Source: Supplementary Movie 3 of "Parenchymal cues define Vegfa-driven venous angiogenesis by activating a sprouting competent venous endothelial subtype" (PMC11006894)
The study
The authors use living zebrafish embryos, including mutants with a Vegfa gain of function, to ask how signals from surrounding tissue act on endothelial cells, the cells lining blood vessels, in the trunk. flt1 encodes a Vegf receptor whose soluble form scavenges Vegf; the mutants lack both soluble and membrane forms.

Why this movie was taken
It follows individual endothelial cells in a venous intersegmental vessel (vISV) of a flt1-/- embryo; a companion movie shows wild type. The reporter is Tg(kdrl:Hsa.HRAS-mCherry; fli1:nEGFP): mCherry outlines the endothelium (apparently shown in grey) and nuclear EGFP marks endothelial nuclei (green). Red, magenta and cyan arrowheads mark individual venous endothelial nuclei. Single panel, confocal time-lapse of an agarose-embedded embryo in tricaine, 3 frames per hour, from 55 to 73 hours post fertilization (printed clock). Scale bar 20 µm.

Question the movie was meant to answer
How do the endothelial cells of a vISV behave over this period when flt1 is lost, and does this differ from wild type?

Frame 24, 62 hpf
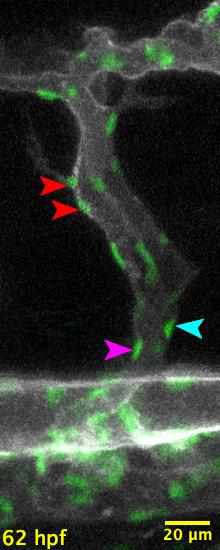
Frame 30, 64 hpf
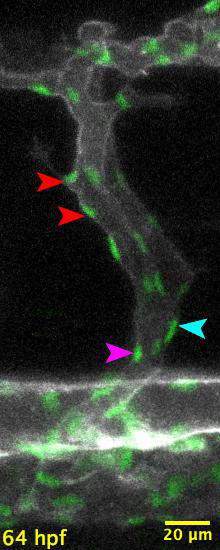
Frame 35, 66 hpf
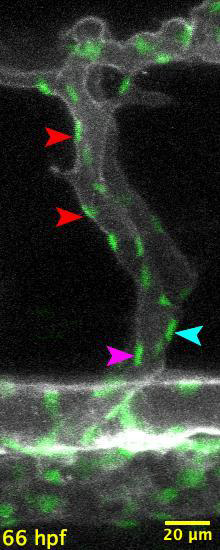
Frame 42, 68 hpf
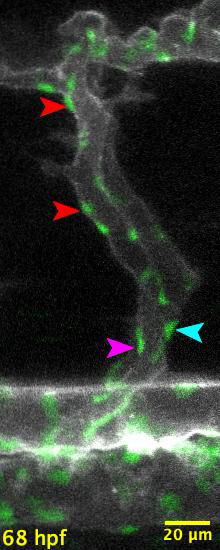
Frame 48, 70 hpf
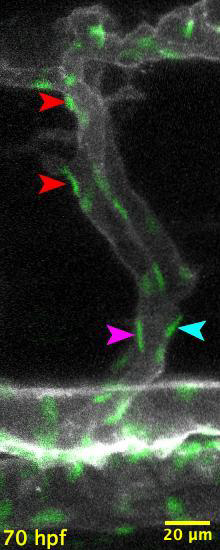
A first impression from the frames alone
Sister cells swap roles: the daughter at the sprout base leaves it, and the trailing sister later moves into it. Seen: after division one nucleus sits at the sprout base (frames 24-30). It turns, climbs the wall (32-42) and stalls below the DLAV. Its sister stays about where it was until about 68 hpf, climbs to the same site and stands outside the wall at frame 56. Established: tip and stalk roles in zebrafish sprouts can be exchanged. Inference: the sprouting bias may belong to a place on the wall (local Vegfa, matrix gap, weak junction) rather than to a cell that inherits tip identity. That would suit excess ligand acting on whichever cell reaches the spot. The exit rests on the last two or three frames, and the sister overlaps an unmarked nucleus at about 69 hpf.

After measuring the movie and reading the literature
Sprouting nucleus is the neighbour, not the sister
In one zebrafish vein lacking flt1, a daughter cell's nucleus does leave the base of a side sprout, but the nucleus that later moves out there is most likely a neighbour that passed the other daughter, not the sister that the movie's arrowhead points to.

First, what is missing: no 3D or lineage-marked tracking exists for this movie, so identity through the overlap is inferred. Everything below concerns one event in one vein.

The reader saw a daughter nucleus leave the base of a side sprout, and its sister later take that place. The first part is there. The second most likely is not.

The marked nucleus divides at frame 23. The upper daughter sits at the sprout base until frame 30, turns, and climbs about 32 µm in under four hours before stalling below the dorsal vessel. The protrusions outside the wall had begun to shrink before it left, reached a minimum at frame 33 without vanishing, and were large again by frame 44. Its climb fits the upstream migration that venous cells show generally, so no change of role is needed; the cause is untested.

The sister hardly moves from frame 26 to 42. An unmarked, brighter, longer nucleus climbs the same wall and merges with it in frames 43-46. When they part, a round dim nucleus is at the sister's place, and a long one with the neighbour's total signal runs ahead to the sprout. Flux was 79 and 120 before, 73 and 124 after; area and length agree with overtaking. Not everything agrees: short axis over the full window favours no swap, the runner's mean brightness is nearer the sister's, and the lower nucleus brightens and lengthens in the last frames.

The paper supplies a second reading. Suppl. Fig. 9a shows this same vessel, with the red arrowhead on the lower neighbour at 64 and 68 hpf and on the sprouting nucleus at 72 hpf. Figure and movie therefore disagree, and most measurements side with the figure. I put an arrowhead switch at about 90%.

The sister exchange is thus probably a labelling artefact, and the inference built on siblings is not supported. That place matters more than lineage is neither shown nor refuted: two nuclei visit about one site, but protrusions return while the later nucleus is still well below, and cell borders are not visible. None of four other movies can test it.

The nearest paper, PMC5234075, already reported nuclei moving to sprout initiation points and 45% retraction in flt1 mutants; overtaking inside sprouts is also known. What is left as possibly new is a handover of one site between non-sisters, seen once. The practical result is a correction: the lower red arrowhead should not be read as a lineage track after frame 42, about 68 hpf.

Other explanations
A) True sister move, as first read (about 8%). For: movie arrowheads; nuclei would keep their order along the wall; short axis over the full window; late brightening of the lower nucleus. Against: sister and neighbour would have to exchange place, flux, area and length at once; Suppl. Fig. 9a.
B) A third cell exits (about 2%). Against: continuous trace in frames 47-56, largest step 5.7 µm. Whether the nucleus is truly outside the wall in depth is untested.
C) A fixed place recruits whichever cell arrives (untested; needs exit sites mapped in many veins with Vegfa or neurons). For: two nuclei visit about the same site, within about 5 µm. Against: n = 1 vein; protrusions have regrown by frames 40-44, while the later sprouting nucleus is still well below; two separate protrusions exist late.
D) General upstream migration carries nuclei past the site, which would explain the upper daughter's departure with no role change (likely, but cause untested). The protrusion shrank partly before the nucleus left, so departure need not have caused retraction.

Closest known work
Nearest: PMC5234075 (Wild 2017, opened by passages), flt1 mutant with the same kind of reporters: nuclei move toward sprout initiation points, within 5 µm in more than 80%, and 45% of hyperactive-cell sprouts retract. Same: nucleus moving to a vISV sprout site; retraction. Differs: the passages read do not describe one nucleus leaving a site and a different one arriving. PMC11006894 (source, opened): neural cues position venous sprouts; mostly one cell per sprout. PMC4654812 (Boas and Merks 2015, opened) and PMC4961802 (opened): overtaking for the tip position within multicellular sprouts; differ in place and cell type. PMC4610218 (division in zebrafish sprouts; not opened, search listing only). Left as new: only the possible handover of one site between two non-sister nuclei, n = 1.

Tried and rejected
Two-Gaussian separation of frames 43-46: solutions jump and cannot settle identity. Drift: accumulated image shift reaches about 10 px, mainly after frame 36, while the aortic band drifts the other way, so the sprout-base position is known only to about 5 µm; drift cannot swap adjacent nuclei. Spliced or repeated frames: a frame-difference test flagged none. Arrowheads were masked in the sprout-area measure, which changes its window somewhat. Other movies: none has both labelled nuclei and a seen sprout.

